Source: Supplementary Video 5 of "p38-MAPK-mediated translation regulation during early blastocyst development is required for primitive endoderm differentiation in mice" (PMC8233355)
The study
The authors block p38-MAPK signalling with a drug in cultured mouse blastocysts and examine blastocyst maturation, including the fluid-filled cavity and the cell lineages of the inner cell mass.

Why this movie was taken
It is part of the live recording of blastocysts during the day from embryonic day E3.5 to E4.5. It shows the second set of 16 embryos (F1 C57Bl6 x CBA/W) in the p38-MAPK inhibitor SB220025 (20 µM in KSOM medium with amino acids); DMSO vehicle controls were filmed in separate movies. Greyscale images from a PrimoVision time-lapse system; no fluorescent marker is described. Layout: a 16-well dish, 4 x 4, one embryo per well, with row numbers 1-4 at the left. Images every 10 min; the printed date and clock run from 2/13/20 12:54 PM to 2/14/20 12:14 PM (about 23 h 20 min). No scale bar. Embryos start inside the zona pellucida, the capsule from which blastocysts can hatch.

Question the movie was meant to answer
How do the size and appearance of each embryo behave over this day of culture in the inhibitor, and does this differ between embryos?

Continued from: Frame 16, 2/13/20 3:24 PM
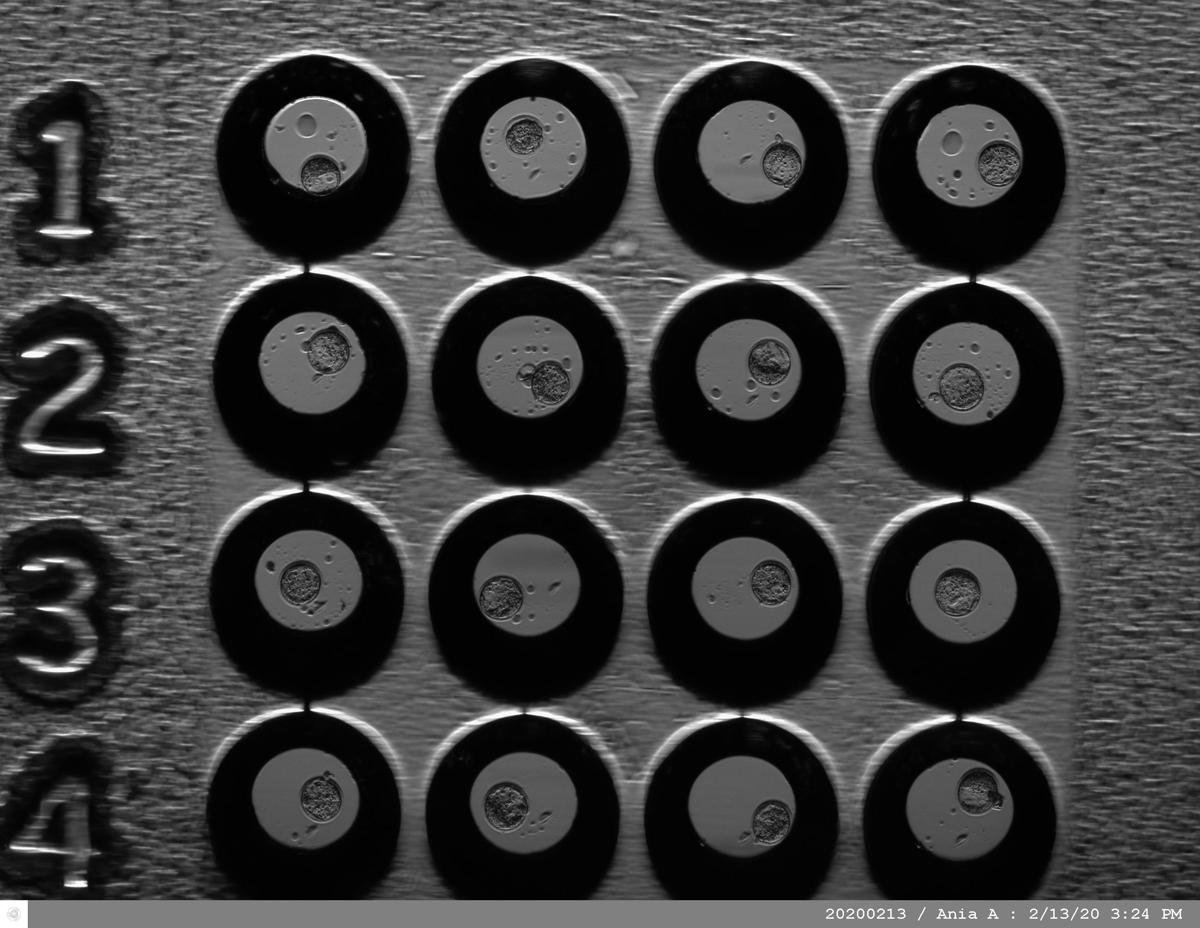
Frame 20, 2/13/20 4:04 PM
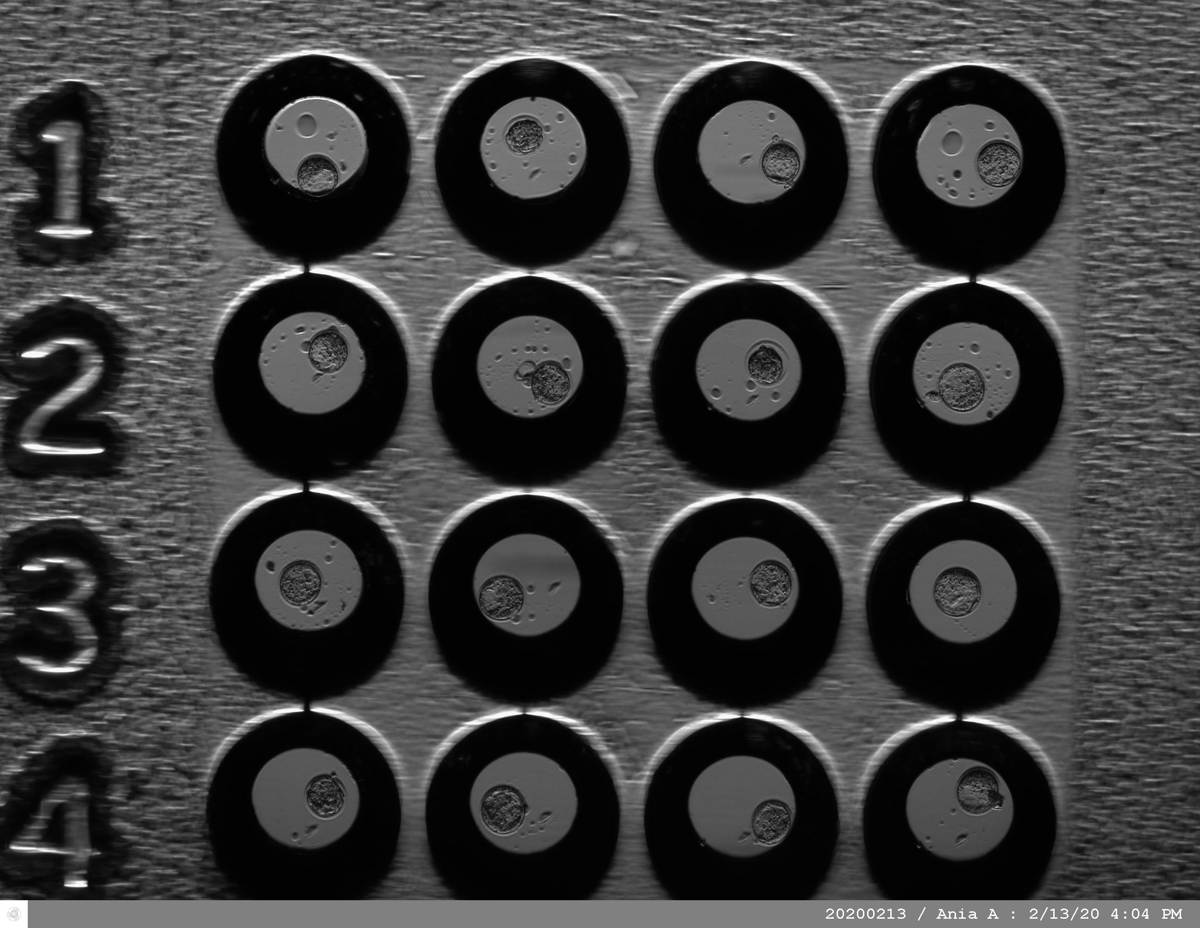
The third embryo in row 2 collapses. It nearly fills its zona at 3:44 PM, with its cavity in view, but has pulled away by 3:54 PM and is a dense, compact mass inside a wide perivitelline gap by 4:04 PM. Its pale cavity disappears as the volume falls, which directly supports loss of cavity fluid, probably through a brief leak in the trophectoderm. The cells probably pack closer as the epithelium recoils. Row 4's first embryo loses volume more gradually, drawing back from 3:34 PM onward.

The second embryo in row 1 stays contracted, with no clear refilling about 50 minutes after its collapse. Its trophectoderm may still be leaky or may pump slowly; so soon after a collapse this does not yet implicate p38-MAPK.

Other embryos keep filling: row 2's last is now about 11% wider than at the start, and a rounded, smooth region, probably its cavity, shows more distinctly in row 3's second. Beads of material outside several zonae, clearest at row 2's last and second, suggest that pressure is pushing trophectoderm out, but no embryo hatches.

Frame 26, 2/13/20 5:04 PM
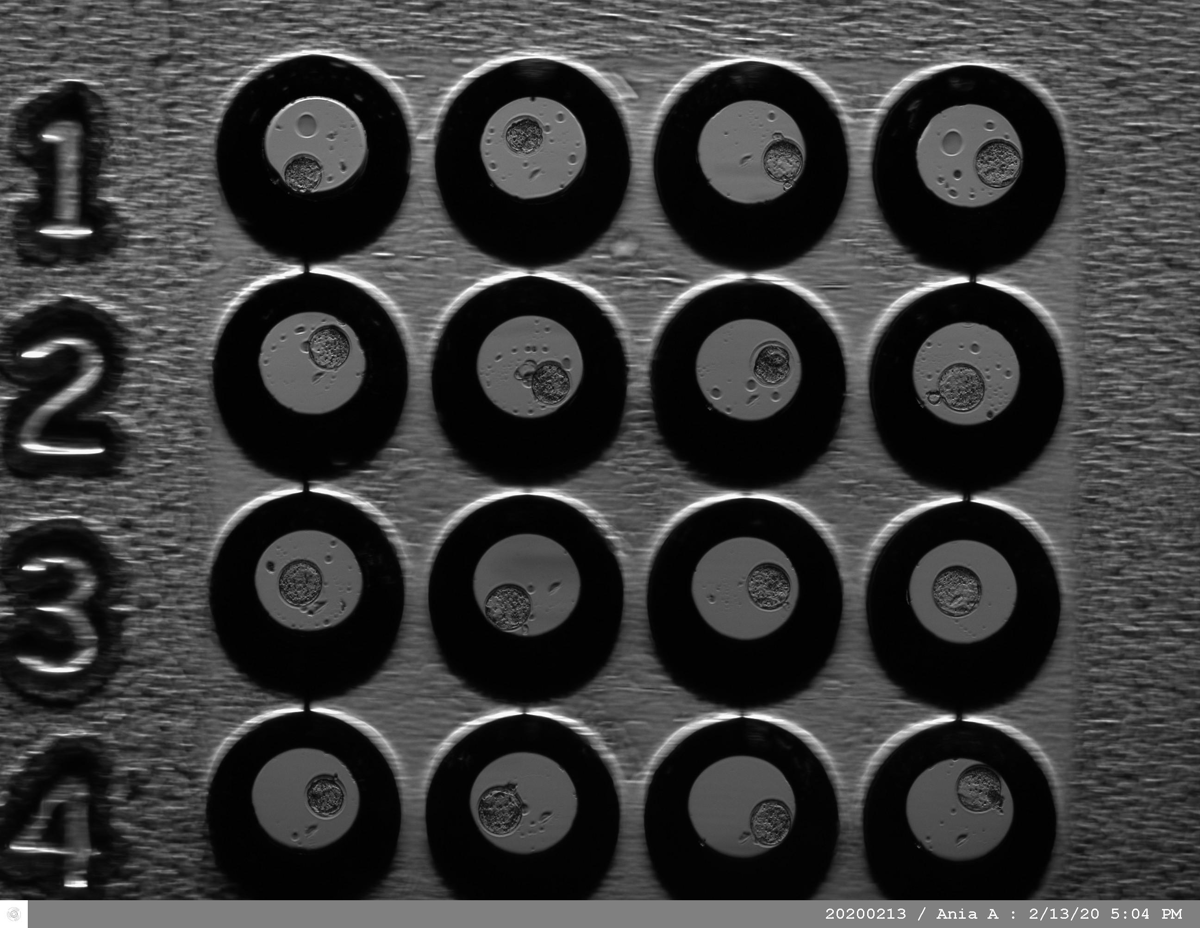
The contracted blastocysts have not rebuilt their cavities. The third embryo in row 2 is still a dense mass in a wide perivitelline gap over an hour after its fluid loss, the second in row 1 remains contracted nearly two hours after its own, and the first in row 4 also stays small. Their trophectoderm either has not resealed or is pumping ions too slowly for water to restore visible volume. Slow recovery would fit impaired filling under p38-MAPK inhibition, but three embryos without vehicle controls cannot show that.

Others keep expanding, so the dose does not stop filling in general: row 2's last embryo is about 17% wider than at the start, and the last embryos in rows 1 and 3 and the second in rows 3 and 4 also enlarge. A rounded vesicle stands outside row 2's last embryo, and a lobe emerges at row 4's second from about 4:14 PM, probably trophectoderm herniating through small zona openings. The first in row 1 slides along its well wall again and its pale, smooth region becomes less distinct, as expected if rolling turned its cavity from view. No embryo has fully hatched.

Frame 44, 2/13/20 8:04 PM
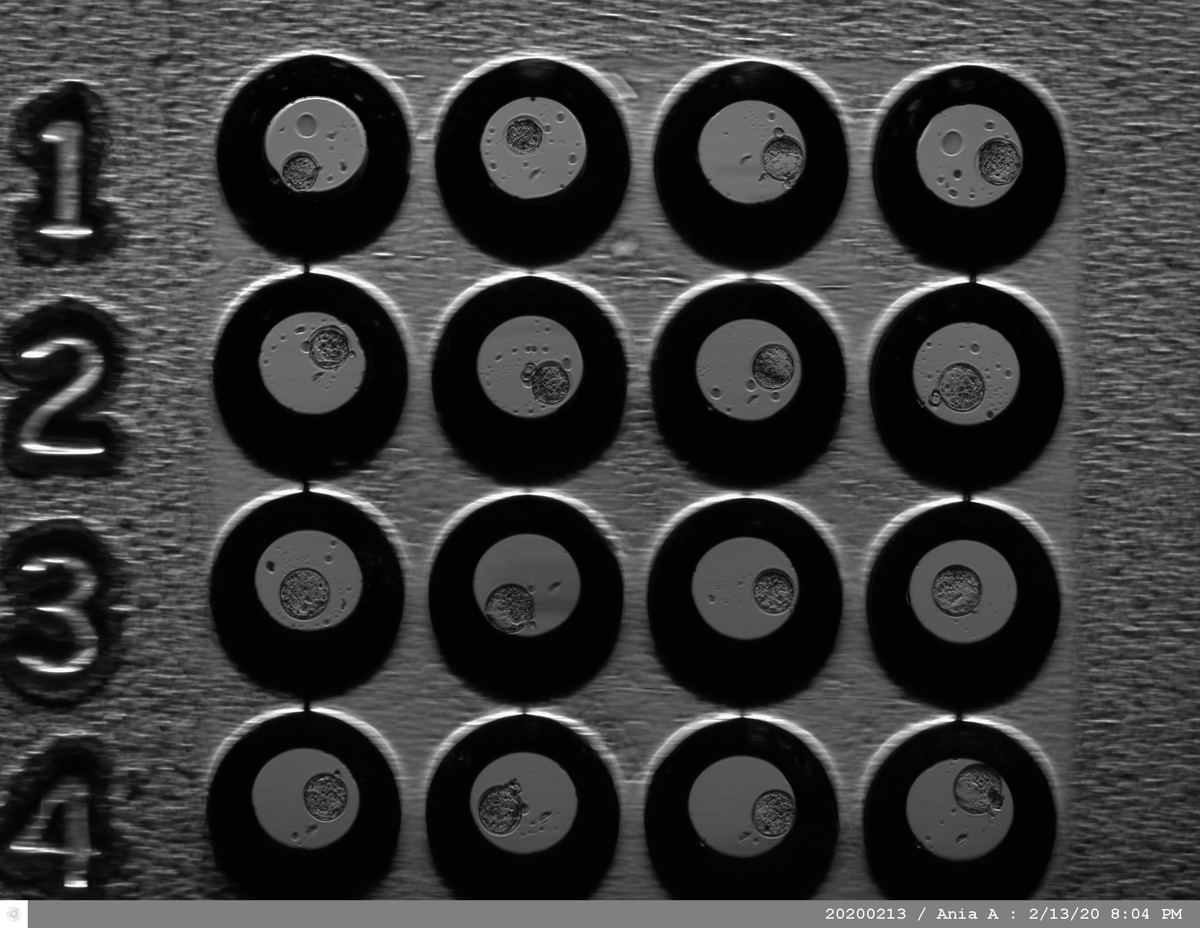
The third blastocyst in row 2 and the first in row 4 rebuild their cavities, so their trophectoderm can still reseal and pump in SB220025. Row 2's third is dense inside a wide gap at 5:04 PM, visibly larger by 6:34 PM and nearly fills its zona by 8:04 PM, with a smooth cavity beside its coarse cells. Row 4's first recovers over the same hours. This weakens the earlier suggestion of impaired filling, though the rate cannot be compared without controls. The second embryo in row 1 shows no comparable recovery.

Two other embryos lose fluid abruptly. Row 1's last, one of the largest by 6:54 PM, is drawn back with a crumpled outline by 7:34 PM, and row 2's first retracts between 7:34 and 7:44 PM. The group is thus cycling asynchronously between leakage and refilling.

Row 1's third shows a large cavity beneath a cap of dense cells, probably the inner cell mass, with rounded beads at its zona. Lobes also persist at row 4's second and row 2's last. Pressure may be squeezing trophectoderm through zona openings, but attached fragments are possible, and no embryo has clearly hatched.

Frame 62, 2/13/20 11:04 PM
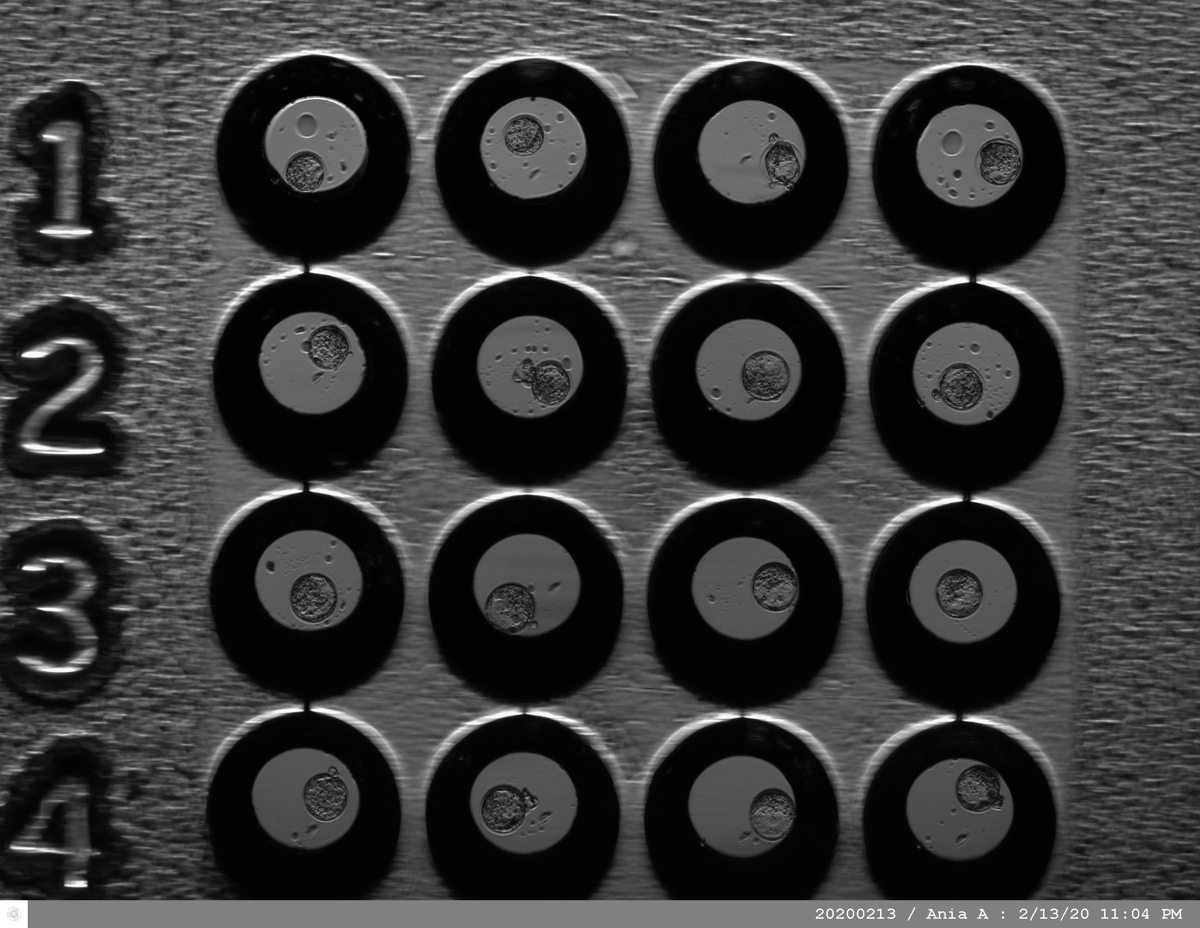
Asynchronous leakage and refilling spreads through the group in SB220025. The third embryo in row 3 completes a whole cycle: it nearly fills its zona at 8:14 PM, is compact inside a gap by 8:24 PM, then enlarges over the next hours and fills its zona again by 11:04 PM, with a smooth cavity in view. Its trophectoderm has probably resealed and kept pumping ions, with water following. The third in row 2 keeps gaining volume, and the second in row 1 refills at last, so its hours of contraction were reversible.

Many others lose fluid: the last in row 4 between 9:04 and 9:14 PM, the first in row 3 by about 9:44 PM, the last in row 1 between 9:34 and 9:44 PM, the last in row 2 between 10:34 and 10:44 PM, and the third in row 1 between 10:54 and 11:04 PM. As row 2's last embryo contracts, the vesicle outside its zona shrinks with it, which suggests that the two share fluid, as a trophectoderm hernia would. Protrusions at row 4's second embryo shift around its edge as it probably rolls; none has clearly hatched. Without controls, this pace cannot be tied to p38-MAPK.

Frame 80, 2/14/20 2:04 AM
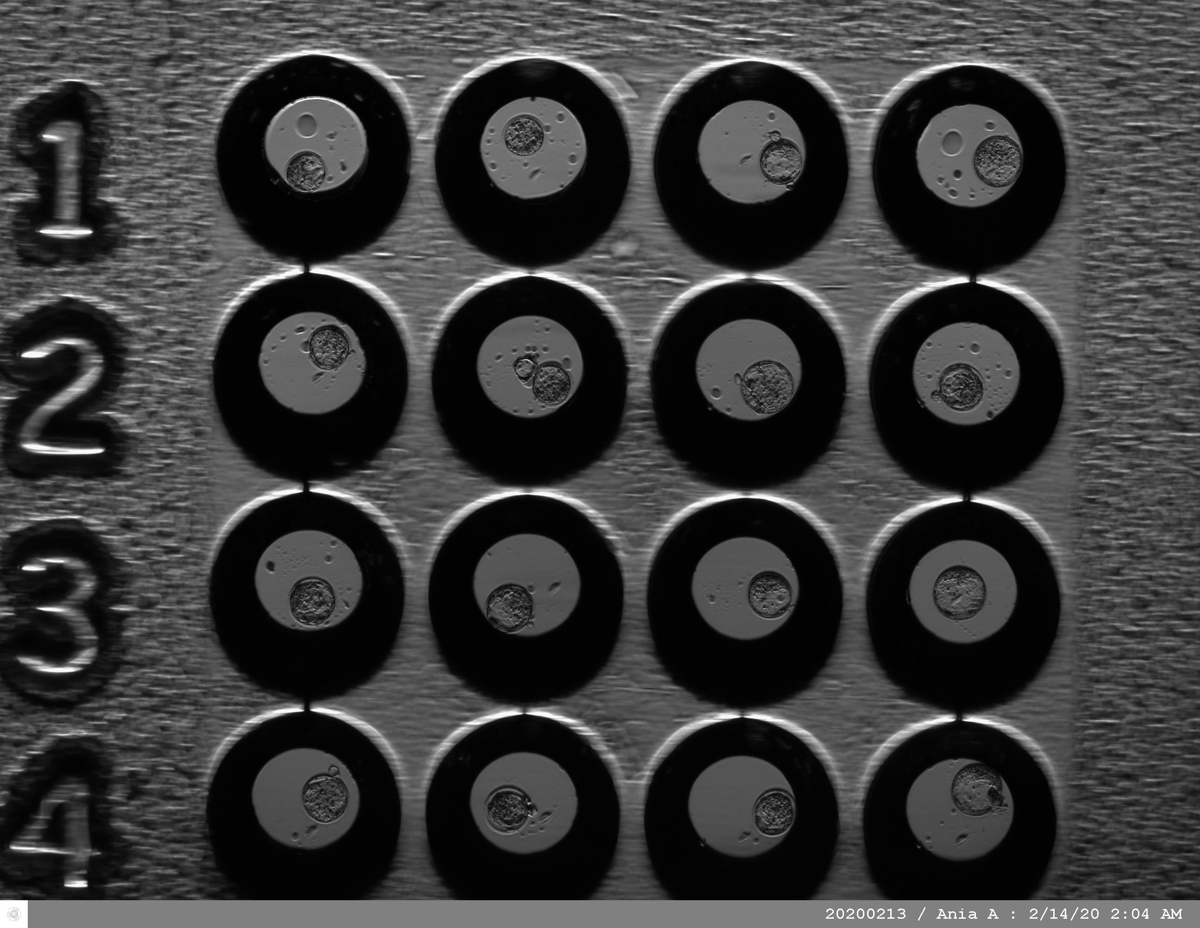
Several blastocysts now pump in fluid faster than they lose it, and some expand past their earlier size. The third embryo in row 2 enlarges most clearly until about 12:34 AM and keeps that volume. Its outer boundary widens too, so cavity pressure is probably stretching and thinning the zona. Its trophectoderm can thus hold pressure, not merely reseal, in SB220025. The last embryos in rows 3 and 4 also grow, and the third in row 1 becomes round again within about two hours, so its fluid loss was transient.

Leakage continues elsewhere: the third in row 4 is contracted by about 12:34 AM, the first in row 3 draws back by 12:54 AM, the second in row 4 retracts between 12:54 and 1:04 AM, and the third in row 3 by 1:14 AM. The irregular lobe beside row 2's second embryo swells into a large vesicle, deflates by 12:14 AM, swells again and deflates by 1:24 AM, each loss taking about 10 minutes while the embryo keeps its outline. This is how a separately sealed, fluid-pumping trophectoderm hernia might behave; none has fully hatched. These divergent outcomes under one dose argue against a uniform block of filling, but not against slower filling relative to controls.

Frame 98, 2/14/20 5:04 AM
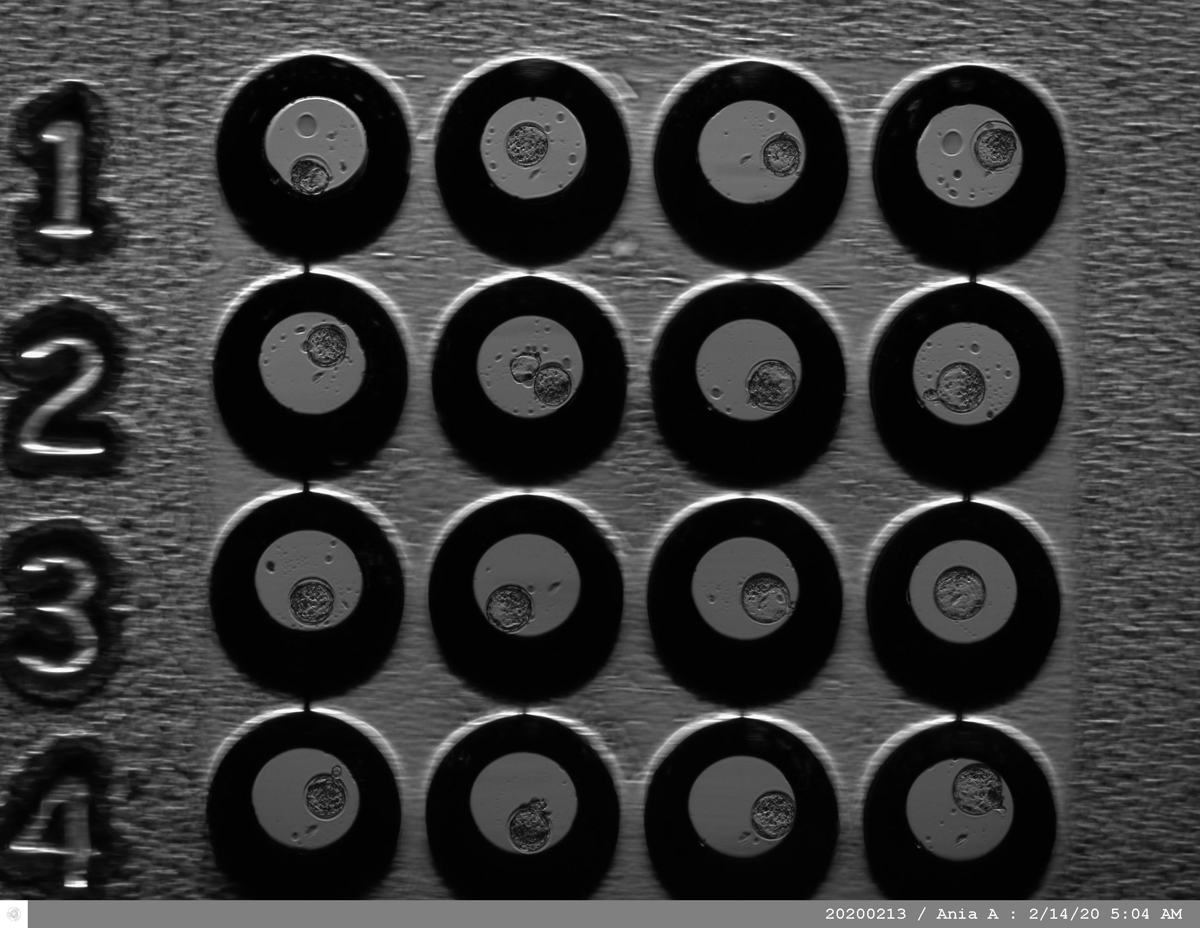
The blastocysts keep cycling between filling and leakage, and some complete most of a cycle within this interval. The third embryo in row 1 shrinks between 2:44 and 2:54 AM to a narrow mass and is round again by 5:04 AM, though still inside a gap, so its trophectoderm is recovering from a second fluid loss. The last in row 1 swells until 4:24 AM to its largest size so far, stretching its zona, then contracts within 10 minutes and leaves a wide gap. Slow growth followed by fast loss suggests pressure opened a transient leak. Row 1's first does the same, contracting between 4:14 and 4:24 AM. Row 4's first contracts by 2:14 AM, refills, and contracts again by 5:04 AM. Row 2's first and row 3's second also draw back between 3:24 and 3:44 AM, and row 2's third begins to by 5:04 AM.

The last embryo in row 2 and the third in row 3 regain volume over hours and show broad, smooth cavities, as expected for ion-driven filling. Lobes persist outside row 4's second embryo, and the vesicle beside row 2's second enlarges; both may be herniating trophectoderm. Under p38-MAPK inhibition, pumping continues while sustained expansion often fails, though collapses also occur without drug.

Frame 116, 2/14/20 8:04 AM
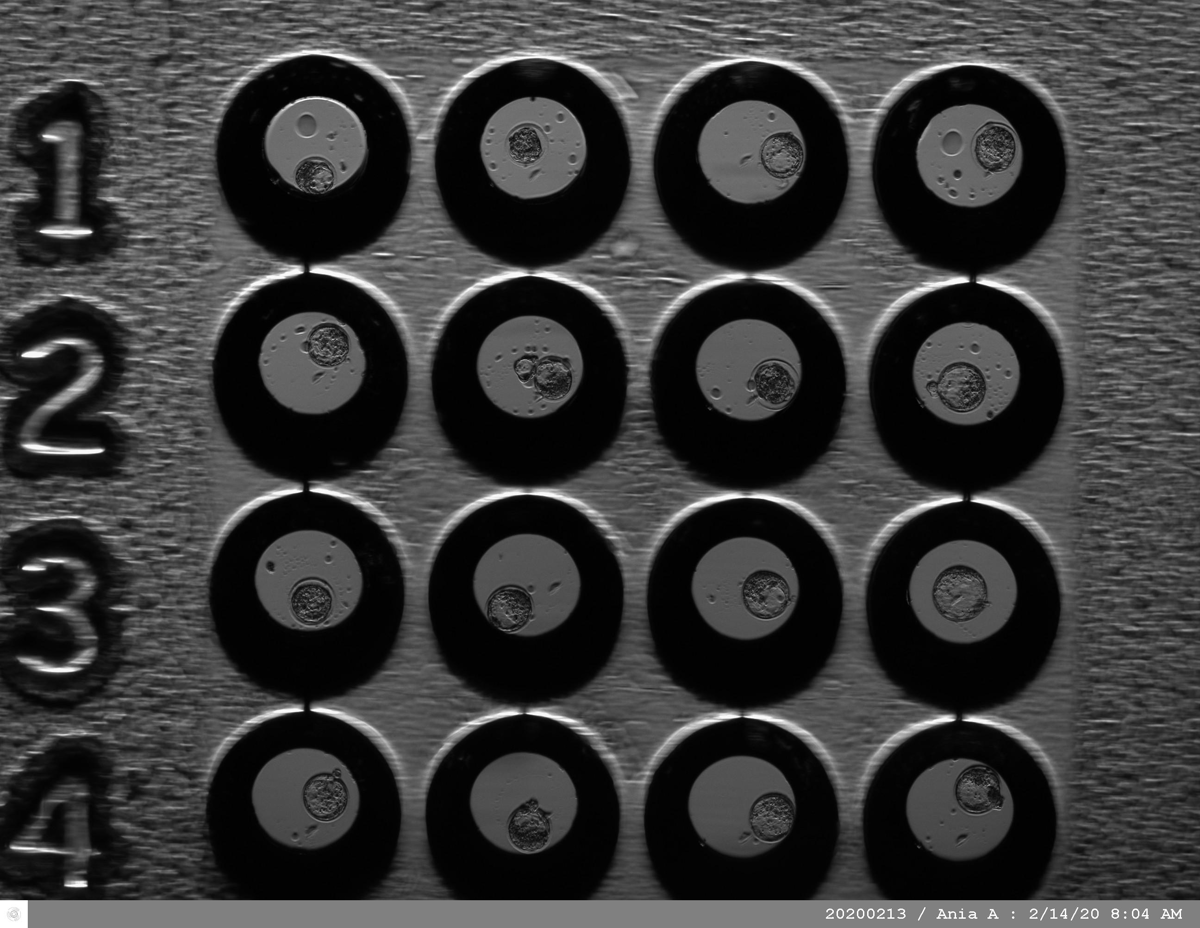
The blastocysts still leak and refill out of step, but two lose volume for most of this interval. The second embryo in row 1 had refilled and swollen by 5:34 AM, then collapses by 5:44 AM to a dense, irregular mass that has not recovered by 8:04 AM. The third in row 2, already partly drawn back, still shows a remnant of its cavity at 5:34 AM but is compact by 5:44 AM and stays so. Its zona remains wide around it, a sign of how far it had been stretched. The last in row 4 also contracts, between 6:34 and 6:44 AM, the second in row 3 by 7:04 AM, and the first in row 3 by 7:54 AM. The third in row 1 instead becomes larger and rounder, and the last in row 2 holds a broad cavity, so their trophectoderm still pumps.

The vesicle beside row 2's second embryo deflates by 5:34 AM, rounds up again by 7:04 AM and is smaller by 8:04 AM. Its earlier enlargement was thus not steady growth. This cycling favours a fluid-filled trophectoderm hernia over inert debris. No embryo has fully hatched in SB220025.

